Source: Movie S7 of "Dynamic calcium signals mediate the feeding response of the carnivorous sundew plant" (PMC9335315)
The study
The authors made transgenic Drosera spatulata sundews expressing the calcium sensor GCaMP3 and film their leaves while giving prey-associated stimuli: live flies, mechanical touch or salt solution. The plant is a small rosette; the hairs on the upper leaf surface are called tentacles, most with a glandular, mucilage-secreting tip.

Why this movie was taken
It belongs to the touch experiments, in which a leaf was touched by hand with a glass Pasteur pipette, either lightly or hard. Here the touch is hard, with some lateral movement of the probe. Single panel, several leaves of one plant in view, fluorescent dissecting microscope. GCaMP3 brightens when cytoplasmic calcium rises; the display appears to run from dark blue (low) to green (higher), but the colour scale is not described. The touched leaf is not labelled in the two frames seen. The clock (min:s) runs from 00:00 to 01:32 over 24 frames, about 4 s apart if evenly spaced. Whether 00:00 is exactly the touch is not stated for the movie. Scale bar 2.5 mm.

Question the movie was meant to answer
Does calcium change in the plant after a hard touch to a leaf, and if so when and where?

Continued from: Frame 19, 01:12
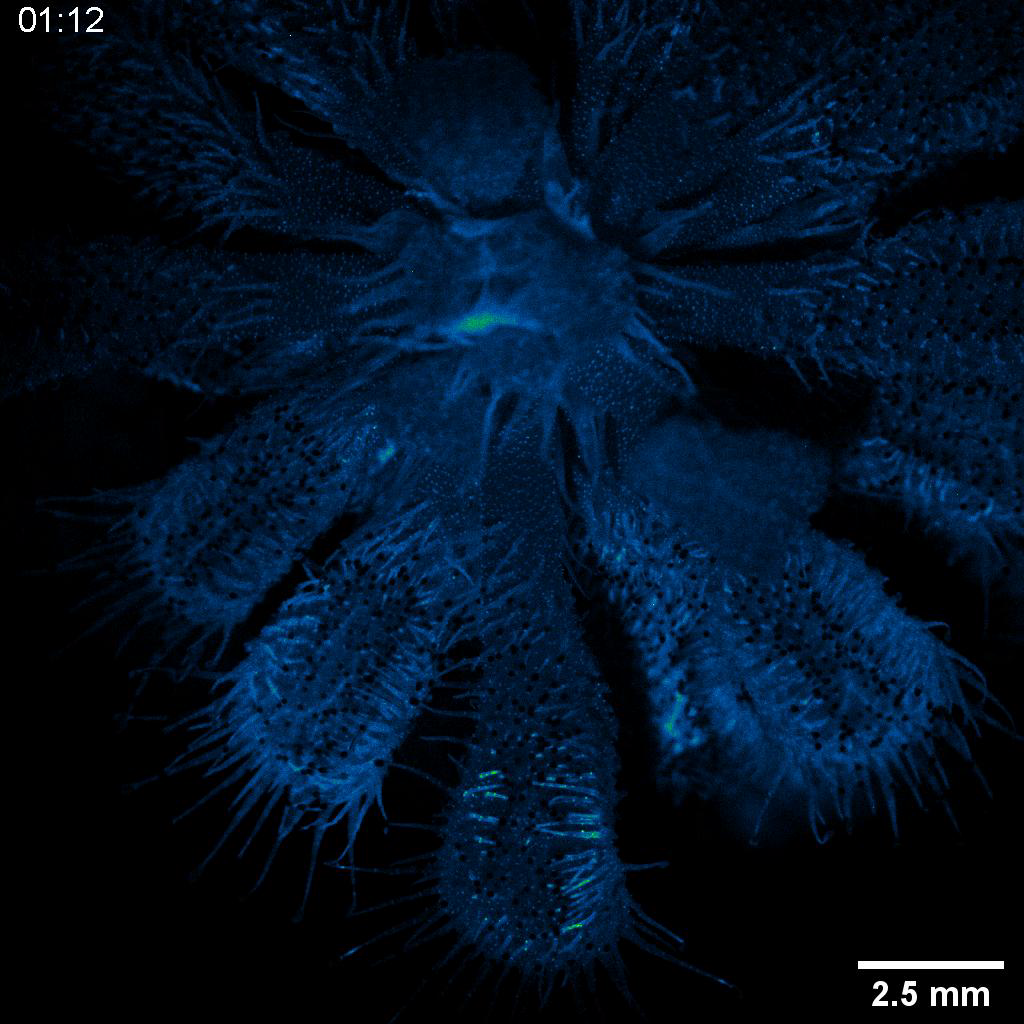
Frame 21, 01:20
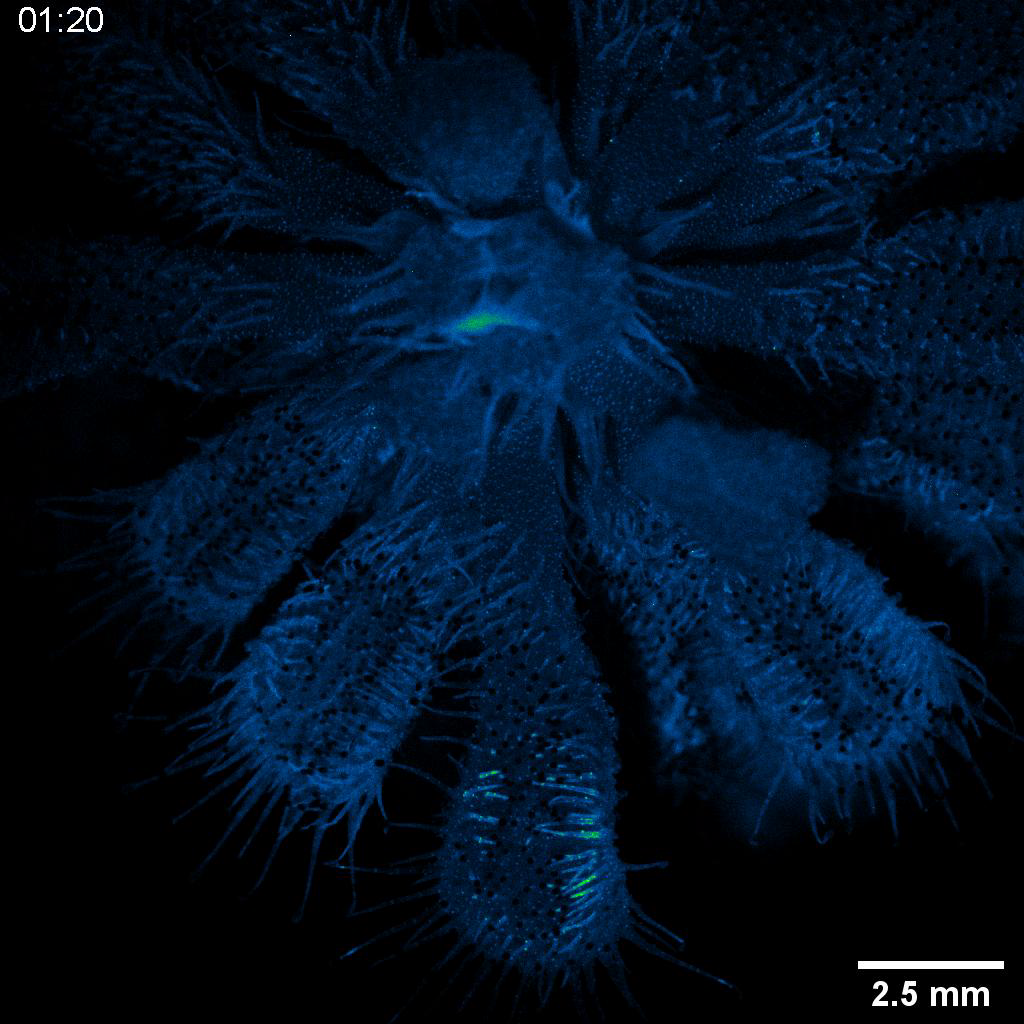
The plant has nearly cleared the systemic calcium wave: the last streak in the older leaf underneath is fading out by 01:16, and a small bright spot near the base of the leaf beyond the touched one's neighbour fades too. Most untouched tissue now gives resting GCaMP3 signal, with only a faint remainder in the leaves reached last.

In the touched leaf, individual tentacles still change their calcium. The stalk near the tip that brightened by 01:12 dims by 01:16 and is back near its surroundings by 01:20, so that was a brief local rise. Two stalks slightly closer to the leaf base brighten by 01:16 and further by 01:20, one of them having crept up since about 01:08, while the blade and most neighbours stay dim. These are probably separate transients in stalk cells disturbed by the probe, too weak or isolated to restart the relay. They need not mean damage: after the gentle touch in Movie S6, a few stalks of this leaf also rebrighten slightly later on. Tissue movement is an unlikely cause, since the leaf stays still here.

The central wedge holds, and no tentacle visibly bends.

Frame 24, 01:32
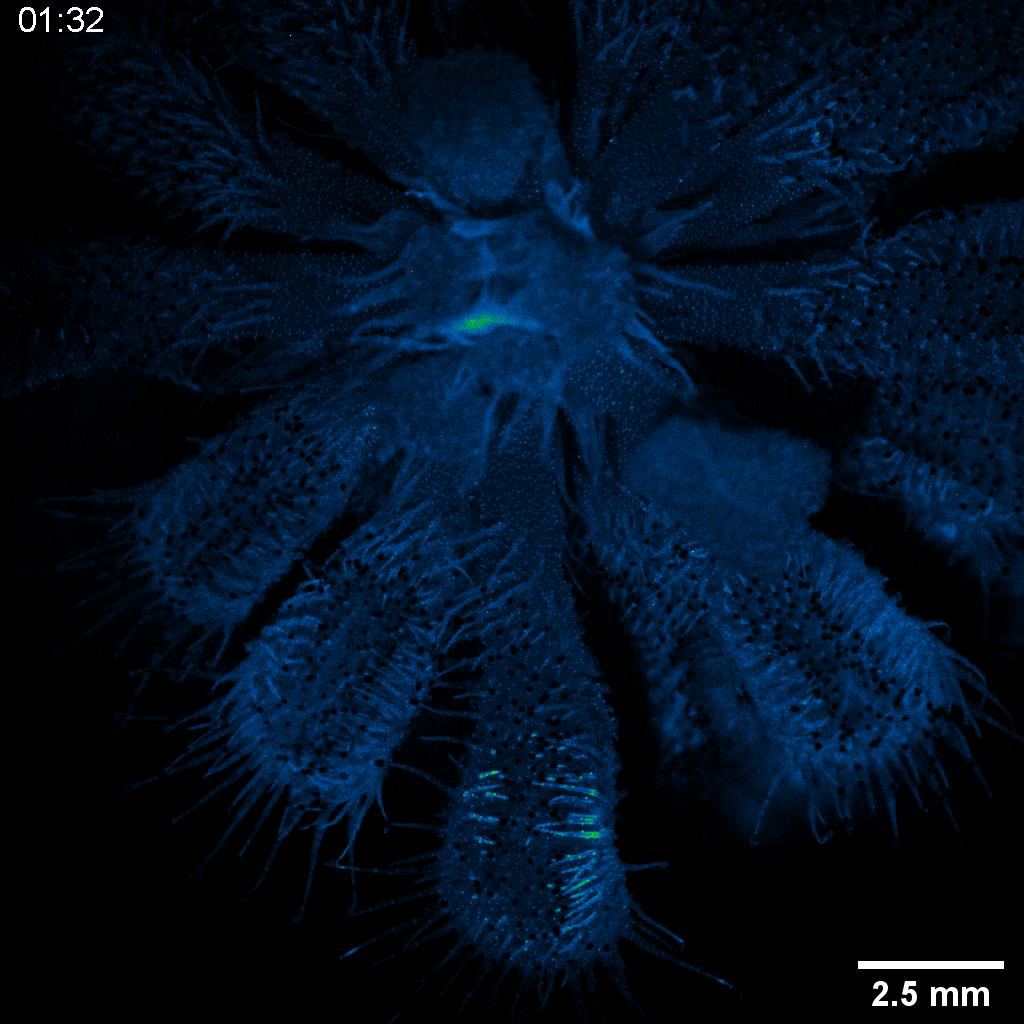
The plant is at or near resting calcium outside the touched leaf, while a few of that leaf's tentacles still show calcium changes of their own. Of the two stalks that brightened by 01:16, one loses more than half of its GCaMP3 rise by 01:24–01:28; the other declines more slowly and keeps about half of its rise at 01:32. On the same side, about 1 mm closer to the leaf base, stalks that were already moderately bright strengthen gradually from 01:12–01:20 and are still brightening at 01:32. Rises have thus appeared or peaked progressively nearer the base, which could be a slow cell-to-cell signal, but independent activity of disturbed stalk cells is equally possible with so few events. None recruits the blade or restarts the wave.

The stalks along the opposite side stay steady, dimmer than before the touch, and the central wedge holds. Across the movie, the hard touch therefore evoked one systemic calcium wave, cleared in about a minute, with only local activity afterward. No tentacle visibly bends, so calcium alone did not cause visible movement within this time; slower responses cannot be judged.

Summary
The sundew traps prey with gland-tipped tentacles and relays stimuli through the leaf; in other work, touched tentacle heads fire action potentials and the tentacles bend. Here GCaMP3 shows low, steady calcium until 00:12, apart from a few bright stalk segments on one leaf and a central wedge. Between 00:12 and 00:16 that leaf's tentacles are pushed aside, and by 00:16–00:24 calcium rises in its tentacles, blade and petiole and reaches the rosette centre, at about 1.3 mm/s. From 00:28 it runs outward into other leaves, at up to about 1.6 mm/s at first and then roughly 0.6–0.8 mm/s along older blades, lighting tentacles together with the blade they stand on. The last leaf fills to its tip by 00:48.

These speeds rule out diffusion of calcium alone. An electrical signal, or chemicals regenerated or swept along the veins, could carry it; Arabidopsis waves of about 0.06–1 mm/s have been explained by bulk flow of amino acids [PMC9586480], and the movie identifies no carrier. Calcium clears broadly in order of arrival, presumably through pumps, with stalks and one older leaf lagging, and untouched leaves are at or near rest by 01:16–01:20. A few stalks on the touched leaf then change locally until 01:32. No tentacle visibly bends.

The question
Yes: calcium changes after the hard touch, first in the struck leaf and then in nearly every leaf in view. The probe is never visible, but the sudden rearrangement of one leaf's tentacles dates contact to between 00:12 and 00:16. The rise is already visible at 00:16, so the first delay is under 4 s; it reaches the centre by 00:24, other leaves by 00:28 and almost all by 00:32. At 00:48 outer blades are filled while the first leaf has faded, and 01:04–01:20 show recovery. In the authors' gentle-touch recording of the same leaf (Movie S6), calcium rises in touched stalks and faintly in the blade but no wave reaches the centre or other leaves, so the systemic response depends on something the hard touch added. One plant and one trial of each cannot separate force from wounding, or from priming by an earlier touch.

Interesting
1. A few stalks on the touched leaf are bright before the wave (00:00) and again at 01:32, but not identically: one side ends up to about a third dimmer, the other brighter. They are probably left over from the gentle touch in Movie S6, where the same stalks lit on contact; I am fairly sure it is not fixed fluorescence, less sure of the gap between recordings. Test: image longer before touch, with a calcium-insensitive reference protein and a dye for damaged cells.

2. One rounded, probably furled young leaf responds from the outside in: at 00:28 only the half farther from the rosette centre is bright, at 00:32 the whole organ, and the outer half then fades first. The signal may enter at a fold and run back toward a tip turned to the centre. Another rounded leaf looks bright only toward its base, yet its dim outer half rises by a similar factor. The order is certain, the anatomy a guess, since both are out of focus. Test: image leaves of staged ages in focus, alongside vein anatomy.

3. Tentacles on untouched leaves receive calcium through the leaf without visibly bending. Head-derived action potentials, or more time, may be needed, although electrically stimulated tentacles of other sundews start bending after 9–51 s [PMC9740574]. The absence of movement here is certain, the explanation is not, and direction within each stalk is too fast to resolve at 4 s per frame. Test: record stalk voltage and calcium together at higher frame rate, then film for hours.

